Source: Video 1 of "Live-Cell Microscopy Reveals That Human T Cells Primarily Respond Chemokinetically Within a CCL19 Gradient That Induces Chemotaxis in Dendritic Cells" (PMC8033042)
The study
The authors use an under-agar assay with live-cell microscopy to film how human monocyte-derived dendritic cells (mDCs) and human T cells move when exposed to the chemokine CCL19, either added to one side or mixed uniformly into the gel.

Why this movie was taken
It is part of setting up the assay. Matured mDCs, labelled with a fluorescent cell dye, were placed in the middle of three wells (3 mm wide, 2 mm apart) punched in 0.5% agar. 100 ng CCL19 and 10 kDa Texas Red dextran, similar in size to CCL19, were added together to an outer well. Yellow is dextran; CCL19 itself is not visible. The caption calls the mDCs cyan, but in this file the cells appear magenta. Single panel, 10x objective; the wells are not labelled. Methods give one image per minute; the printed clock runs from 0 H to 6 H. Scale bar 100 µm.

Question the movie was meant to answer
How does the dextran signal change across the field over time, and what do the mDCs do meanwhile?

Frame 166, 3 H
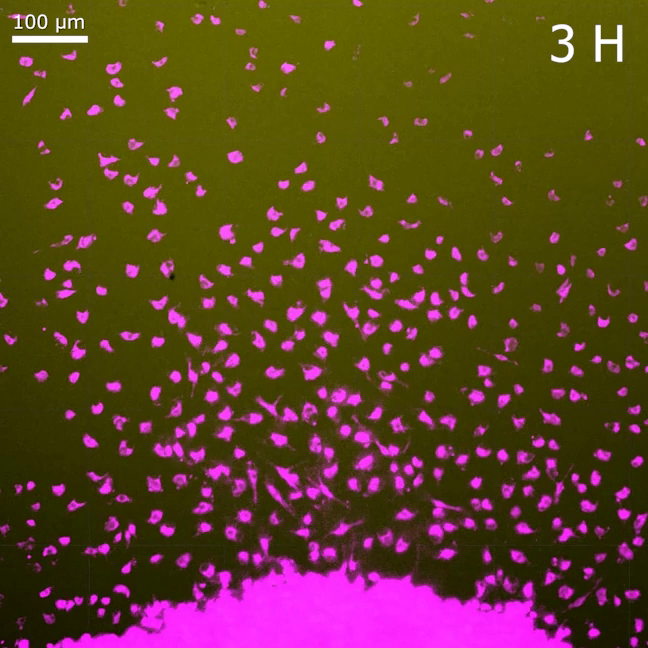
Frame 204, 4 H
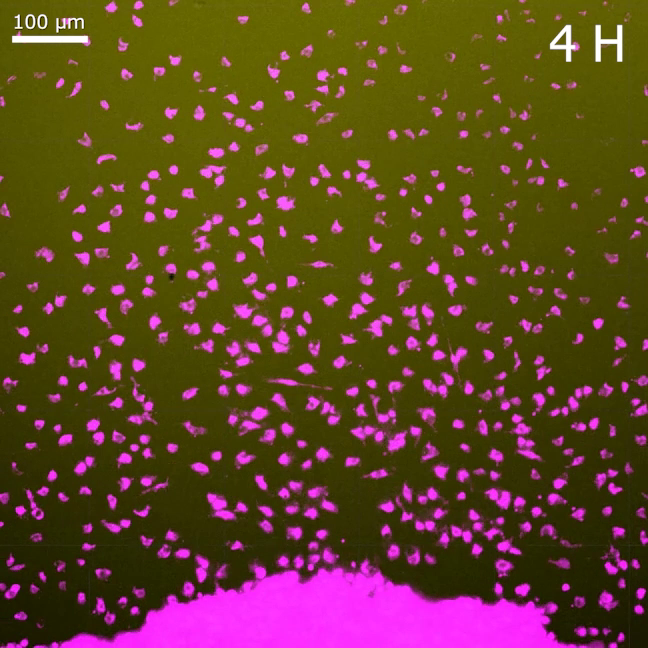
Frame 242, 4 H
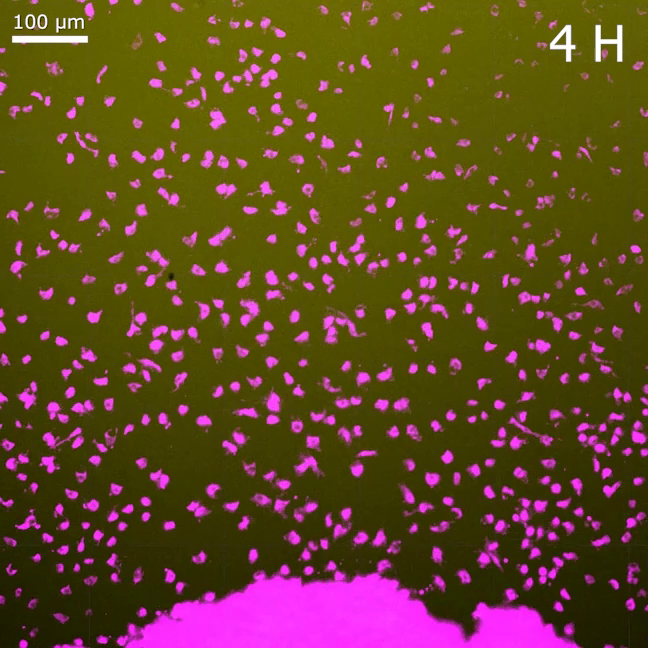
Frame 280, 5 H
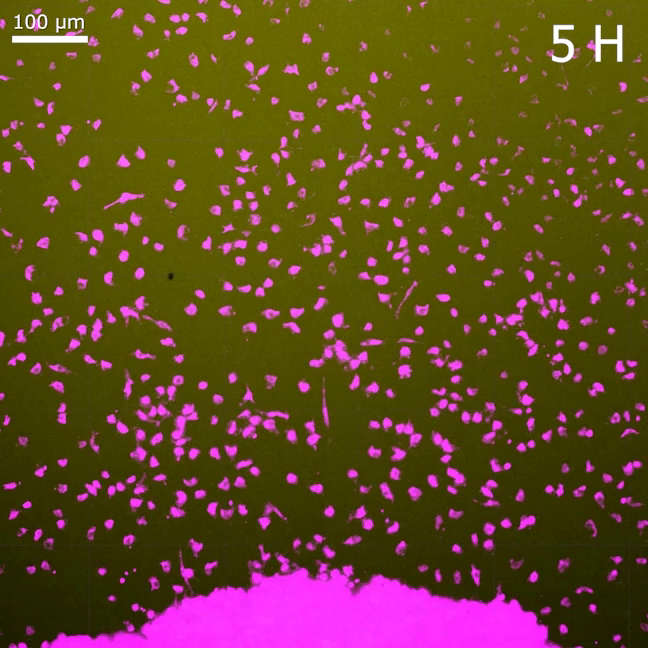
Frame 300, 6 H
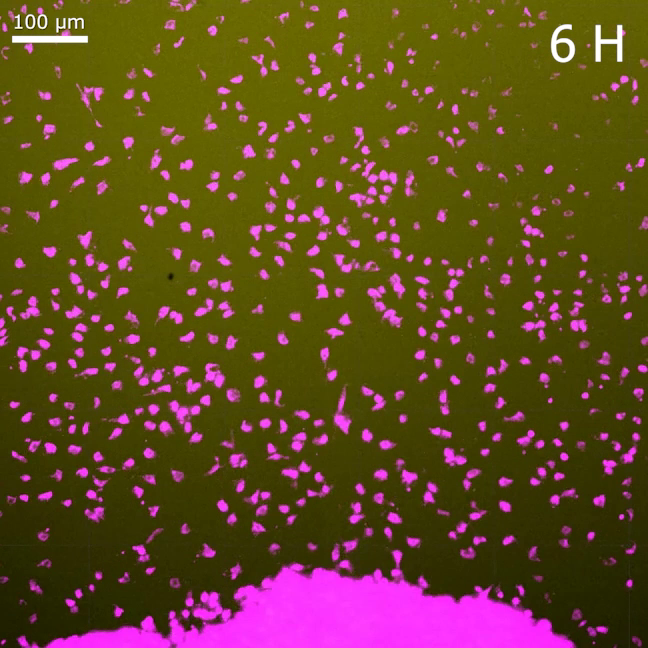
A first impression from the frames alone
MDCs lose heading while the tracer slope and crawling speed persist. Frames and notes: movements within 45 degrees of the source fall from about 80% to 73%, then 65%, then 60%, and backward runs become more common. Short-term speed stays at 5-6 µm/min and the absolute dextran slope holds. Motility and guidance therefore come apart. Established: CCR7 is internalised with CCL19, and chemotactic cells often read relative rather than absolute differences. Inference: the cause could be a flattening CCL19 profile that dextran cannot report, a shallower slope relative to the rising local level, receptor desensitisation, or collisions in the crowd. Newly released cells offer a natural test. If they also steer poorly, the field has changed; if only old emigrants do, the cells have.

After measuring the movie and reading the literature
Dendritic cells gradually lose aim, not speed
Over the last three hours dendritic cells keep crawling at about the same speed but aim less reliably at the chemokine source, and cells fresh from the well aim worse too; because a similar fall occurs without any imposed gradient, the cause is not settled.

Dendritic cells leaving the well first stream towards the CCL19 source and later wander. This is real. The share of 6-min moves aimed within 45° of the source is 0.86 in the third hour (979 tracks), then 0.80, 0.68 and 0.60 (1537 tracks), with intervals that do not overlap. Frame-to-frame speed stays near 6.4 µm/min, although net speed drops somewhat because cells turn more. Simulated crowds, other link settings and an estimate without linking rule out a tracking error.

The cause is not shown. What speaks against the simplest reading comes first: both movies with uniform CCL19 lose heading as well, 0.86 to 0.42 and 0.69 to 0.38, though no gradient was imposed there to decay. Some early 'aim' is therefore outward spreading, perhaps helped by cells depleting CCL19, which nobody measured here. Without chemokine there is little bias at any time.

The first reader asked whether newly released cells also steer poorly. They do, moderately. Under a strict definition, newborns score 0.89 (163 tracks), 0.83, 0.74 and 0.72 (89 tracks), so they lose about 16 points where all cells lose 26. In the same zone and hour, older cells are 2 to 7 points worse, clearly so only in the last hour. The fall is the same for crowded and isolated cells. So crowding is excluded and time on the path is at most a minor part. Newborns cannot separate a changed field from a population that changed while waiting in the well; that needs unexposed cells in a late field.

The absolute dextran difference falls only 10-15% after three hours, while the slope relative to the rising level falls more, about half on the source side, where heading is worst. Relative slope predicts heading better than absolute slope, but clock time beats both, and near the well heading falls with little matching change in tracer. Static shading and unknown display scaling limit these slopes. A weakening relative CCL19 difference remains my first choice, at about 45%.

The paper already states that cells become gradually less directional as steepness decreases and plots falling displacement and straightness with flat speed. Its tracer plot is a fold change, which reconciles it with the nearly constant absolute difference. Later work shows dextran misreports CCL19 in collagen and that dendritic cells lose direction on a CCL19 plateau.

Verdict: a confirmed and already published behaviour. What is added is modest: newborn cells fall too, crowding is excluded, and the uniform controls share the trend.

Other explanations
1. Outward bias made by the cells themselves (CCL19 depletion) or by spreading from the well, fading as the field fills: about 25% as main cause, likely a contributor. For: both uniform movies. Against: gradient stays above uniform; local up/down neighbour imbalance matters little. Depletion was not measured.
2. Whole-population change with clock time, including cells waiting in the well (CCR7 desensitisation, ageing): about 15%. Newborn fall in Videos 1, 3 and 6 fits it. NOT testable here; needs unexposed cells put into a late field.
3. Rising concentration as the cue: about 8%. Rate of rise R2 0.72, collinear with time. PMC9395945 argues against.
4. Time since leaving the well as main cause: about 5%. Young minus old, same zone and hour: 0.02, 0.045, 0.06, 0.065; CI excludes zero only in hour 5-6 (0.003-0.127; 218 vs 106 tracks). A small age effect remains possible.
5. Crowding or identity swaps: about 2%. Fall is the same at every density and spacing (hour 5-6: 0.59, 0.59, 0.60, 0.55); simulation clean.
6. Cells returning from the source well: unlikely by distance (inference).

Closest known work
PMC8033042 (source, opened): nearest; same movie, reports the falling directionality and flat speed. Left as new: newborn cells fall too, crowding excluded, heading also decays in uniform CCL19, absolute vs relative slope.
PMC9234131 (passages opened): human MoDCs in collagen; labelled CCL19 profile differs from 10 kDa dextran; DCs far from a CCL21 source stay motile but do not steer. Same caveat and split; differs in gel and in no late decay within one field.
PMC9395945 (passages opened): mouse BM-DCs; direct in a steep CCL19 zone, not at a 50 nM plateau; spatial sensing. Differs: cells off the gradient also travelled less.
PMC6797211 and PMC3355119: abstract openings only, not opened. A paper on CCR7 as a CCL19 sink is remembered; three searches did not find it; a lead only, and it may already cover rival 1.

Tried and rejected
Identity swaps, gates, lags; density, spacing, neighbour imbalance; splices, drift; absolute slope as predictor (R2 0.01-0.02); age as main cause. Looser newborn cohort (0.87, 0.83, 0.74, 0.68) included broken tracks and overstated the fall; the strict one replaces it. Limits: one movie per condition; median linked track about 21 frames; space-time bins are not independent, so R2 is descriptive; probabilities are judgement.

